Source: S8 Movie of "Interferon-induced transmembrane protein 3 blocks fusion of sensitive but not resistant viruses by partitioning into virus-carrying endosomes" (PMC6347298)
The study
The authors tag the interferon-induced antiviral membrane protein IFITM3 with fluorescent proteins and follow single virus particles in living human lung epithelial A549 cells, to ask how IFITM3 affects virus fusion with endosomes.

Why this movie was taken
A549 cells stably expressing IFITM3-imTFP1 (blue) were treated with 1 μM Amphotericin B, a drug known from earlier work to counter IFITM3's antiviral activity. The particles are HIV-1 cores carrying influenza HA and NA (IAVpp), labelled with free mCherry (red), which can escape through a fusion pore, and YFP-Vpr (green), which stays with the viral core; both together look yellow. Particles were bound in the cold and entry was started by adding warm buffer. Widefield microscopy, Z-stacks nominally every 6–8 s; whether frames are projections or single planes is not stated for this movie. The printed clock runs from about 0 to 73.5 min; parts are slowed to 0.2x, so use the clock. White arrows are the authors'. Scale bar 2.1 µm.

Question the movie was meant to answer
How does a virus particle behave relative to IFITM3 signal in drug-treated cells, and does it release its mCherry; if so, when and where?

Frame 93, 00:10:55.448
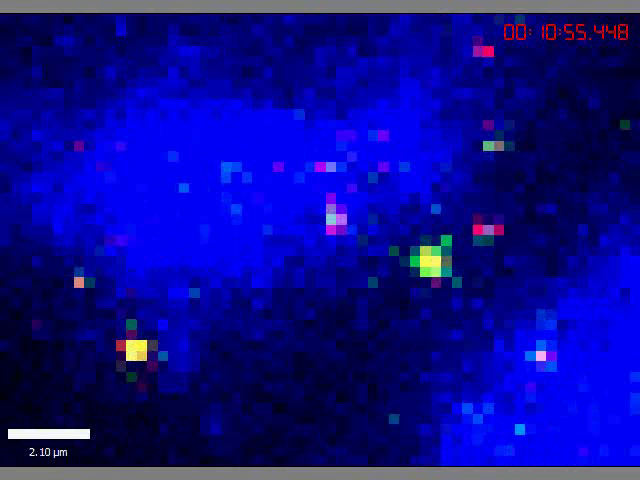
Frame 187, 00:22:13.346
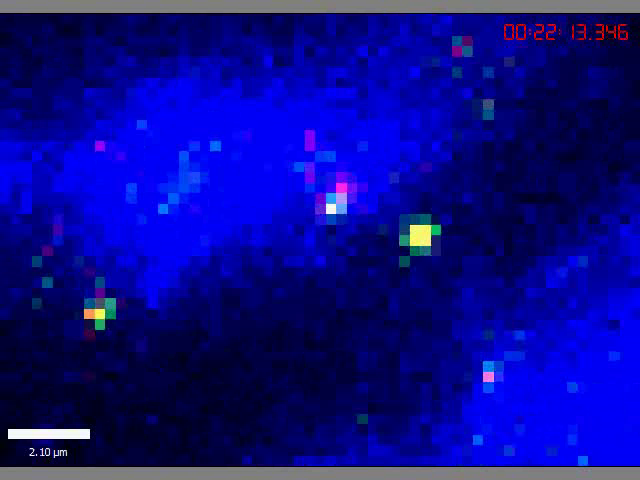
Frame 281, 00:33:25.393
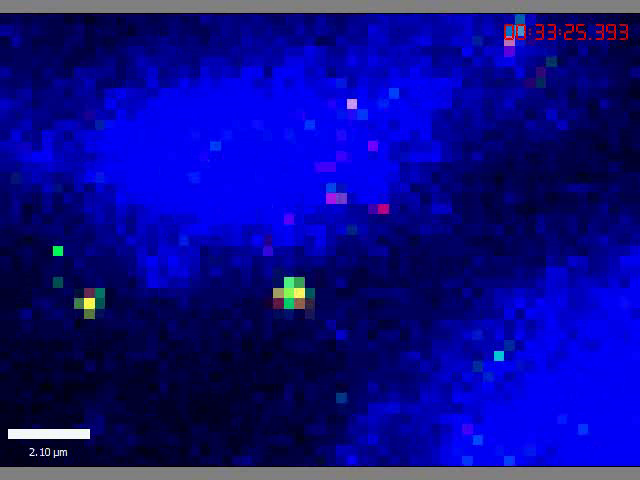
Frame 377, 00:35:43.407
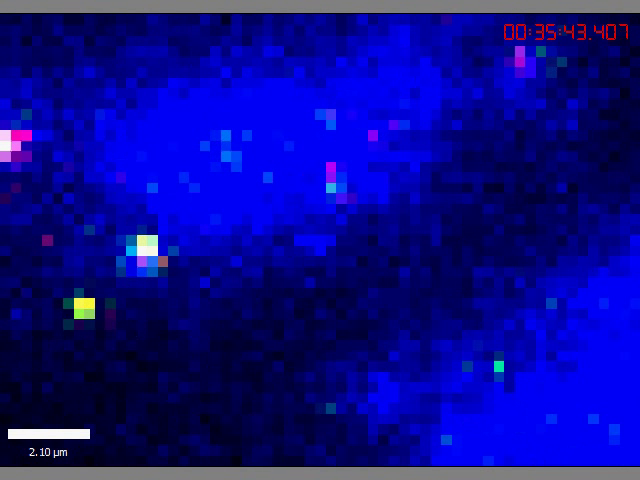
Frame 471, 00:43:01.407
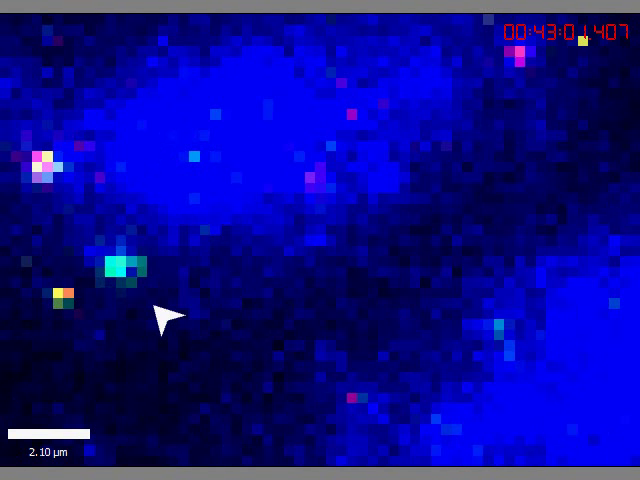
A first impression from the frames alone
YFP-Vpr fades and abruptly returns with mCherry retained, about 13 min before content release: possible small stalled pore or transient acidification. Seen: from about 25 min YFP-Vpr fades almost completely while mCherry persists at the same place (28:13), then YFP is back by 29:13. mCherry is lost only at 42:13-42:19. Established: YFP is quenched by acid, mCherry much less so. In some retroviral systems, sudden YFP recovery from acid marks a pore to the neutral cytosol, and small pores can re-neutralise the virion before they widen enough to release a protein. Inference: a pore passing protons but not mCherry could have opened at about 29 min, outside detectable IFITM3, and widened only 13 min later. Alternatively, Amphotericin B or leaky HA may have let protons in, and the endosome was later neutralised or the virus recycled. Influenza pseudoviruses are not usually acidified inside before fusion, so each reading is unusual.

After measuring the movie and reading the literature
Flu-coated virus acidifies, suddenly recovers, releases contents later
One virus particle wearing influenza proteins, in one drug-treated cell, lost most of its acid-sensitive glow over four minutes and regained it in one step about 13 minutes before its red contents escaped; a tiny early opening into the cell is one possible cause, but it was not tested.

What could not be tested comes first. The movie has no lumenal pH sensor, no inhibitor control and no raw stacks, and it is the only drug movie supplied. The cause of the event is therefore untested, and everything below concerns one particle.

The assay uses two labels in one virus. mCherry escapes when a fusion pore is wide enough; YFP stays with the core and dims in acid. Influenza pseudoviruses normally keep YFP bright until mCherry is lost.

The arrowed particle departs from this. From about 25 min its YFP declines over four minutes to about a tenth of its starting level, while mCherry falls 15-25%. Between 28:55 and 29:13 YFP returns in one step without mCherry loss. The YFP/mCherry ratio goes from 1.46 to 0.25 and back to 1.45; a neighbouring particle stays at 1.3-1.5. Colours remain aligned, no other green object approaches, and no IFITM3 peak sits there. The observation stands. The particle then runs across the cell, acquires IFITM3 at about 33.5 min, and loses mCherry at about 42:13 while YFP stays. Tracking is patchy in that run, so identity across it is likely rather than proven.

The Lassa movie acts as a positive control: the same measurement finds slow quench and one-step recovery, there together with mCherry loss, which the authors explain as an envelope leak followed by a pore. Later Lassa work describes YFP recovery followed by delayed mCherry loss and reads it as a slowly widening small pore. Absence of a sustained re-quench inside an IFITM3 compartment, a class mostly acidic, mildly favours a lasting link to the cytosol.

Against this, none of the four other influenza particles measured shows the dip (S4 and S9 traces incomplete), the 13 min lag is long beside the reported 3.9 min mean, and mCherry rises about 30% after recovery, which leaves room for a second object or focus change. A drug-made leak in the endosome, or return to a neutral compartment, would also restore YFP. I put the pore at about 40% and endosome neutralisation at nearly the same.

The source paper does not show the dip: the trace for this particle starts at 33.5 min, and the text says such quenching is rarely seen for influenza. If a pore opened at 29 min, this example would show widening, not opening, within an IFITM3 compartment. The seven drug-treated co-trafficking fusions could be re-examined from time zero.

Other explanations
1. Endosome neutralised or made leaky (possibly by Amphotericin B), or the carrier recycled to a neutral place, with ordinary fusion only at about 42:13. For: the drug acts on sterol membranes; PMC9410554 itself considers recycling. Against: a rapid run and entry into an IFITM3 compartment follow; no sustained re-quench. Untested. About 35-40%.
2. Another object: a YFP-positive, mCherry-poor particle joining a quenched virus at 29:13. For: R drifts up about 30% within a minute; depth is hidden; the particle moves about 0.6 native pixel at recovery (ordinary jitter). Against: no approaching green object, aligned centroids, R unchanged at the recovery frame, G/R back to its earlier value. About 10%.
3. Focus, chromatic shift or display thresholding. For: clipped display, R down 15-25%. Against: neighbour and field unaffected, five low frames in steady decline, one-step return. About 5%.
4. IFITM3-imTFP1 bleed-through making the recovery. Against: no blue excess at frames 245-249 (core 135-145, surround 141-146). Under 2%.

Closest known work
PMC9410554 (opened, passages read): nearest. LASVpp with the same kind of labels show YFP quench, YFP recovery, then mCherry loss seconds to minutes later or never, read as slowly dilating small pores; mean lag 3.9±0.7 min in control forced fusion. Same: signal sequence and logic. Left as new: one influenza HA particle, under Amphotericin B with IFITM3, with a longer lag of about 13 min.
PMC10406333 (opened, passages read): arenavirus envelope permeabilisation; IAVpp stay tight in acidic endosomes, though leaky HA fusion reports are cited; delayed mCherry release noted for two arenavirus events.
PMC3024281 (opened, passages read): ASLV pseudoviruses with long-lived or reversible small pores, read by content release and lipid dye.
PMC3974867 (opened, passages read): IFITM3 blocks IAV pore formation after hemifusion; nothing on quench and recovery in the passages read.
PMC3739801 and PMC3295812 (abstract openings only, not opened): HIV-1 fusion raises intraviral pH; M2-driven acidification of influenza virions usually precedes pore formation.

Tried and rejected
Bleaching, gain or global focus (neighbour and field flat). Replacement by another mCherry object during the dip (aligned centroids, steady position). Arriving green particle (none seen; depth not excluded). imTFP1 bleed-through (no blue excess). YFP rise near release as extra pH evidence: rejected, since a rise at release is also visible in drug-free IAVpp (Fig 3C). S4 early trace as a second case: rejected, tracker switched objects. S6 one-frame spikes: treated as probable tracker hops, not verified. Folder 'other5' could not be viewed and was not used.

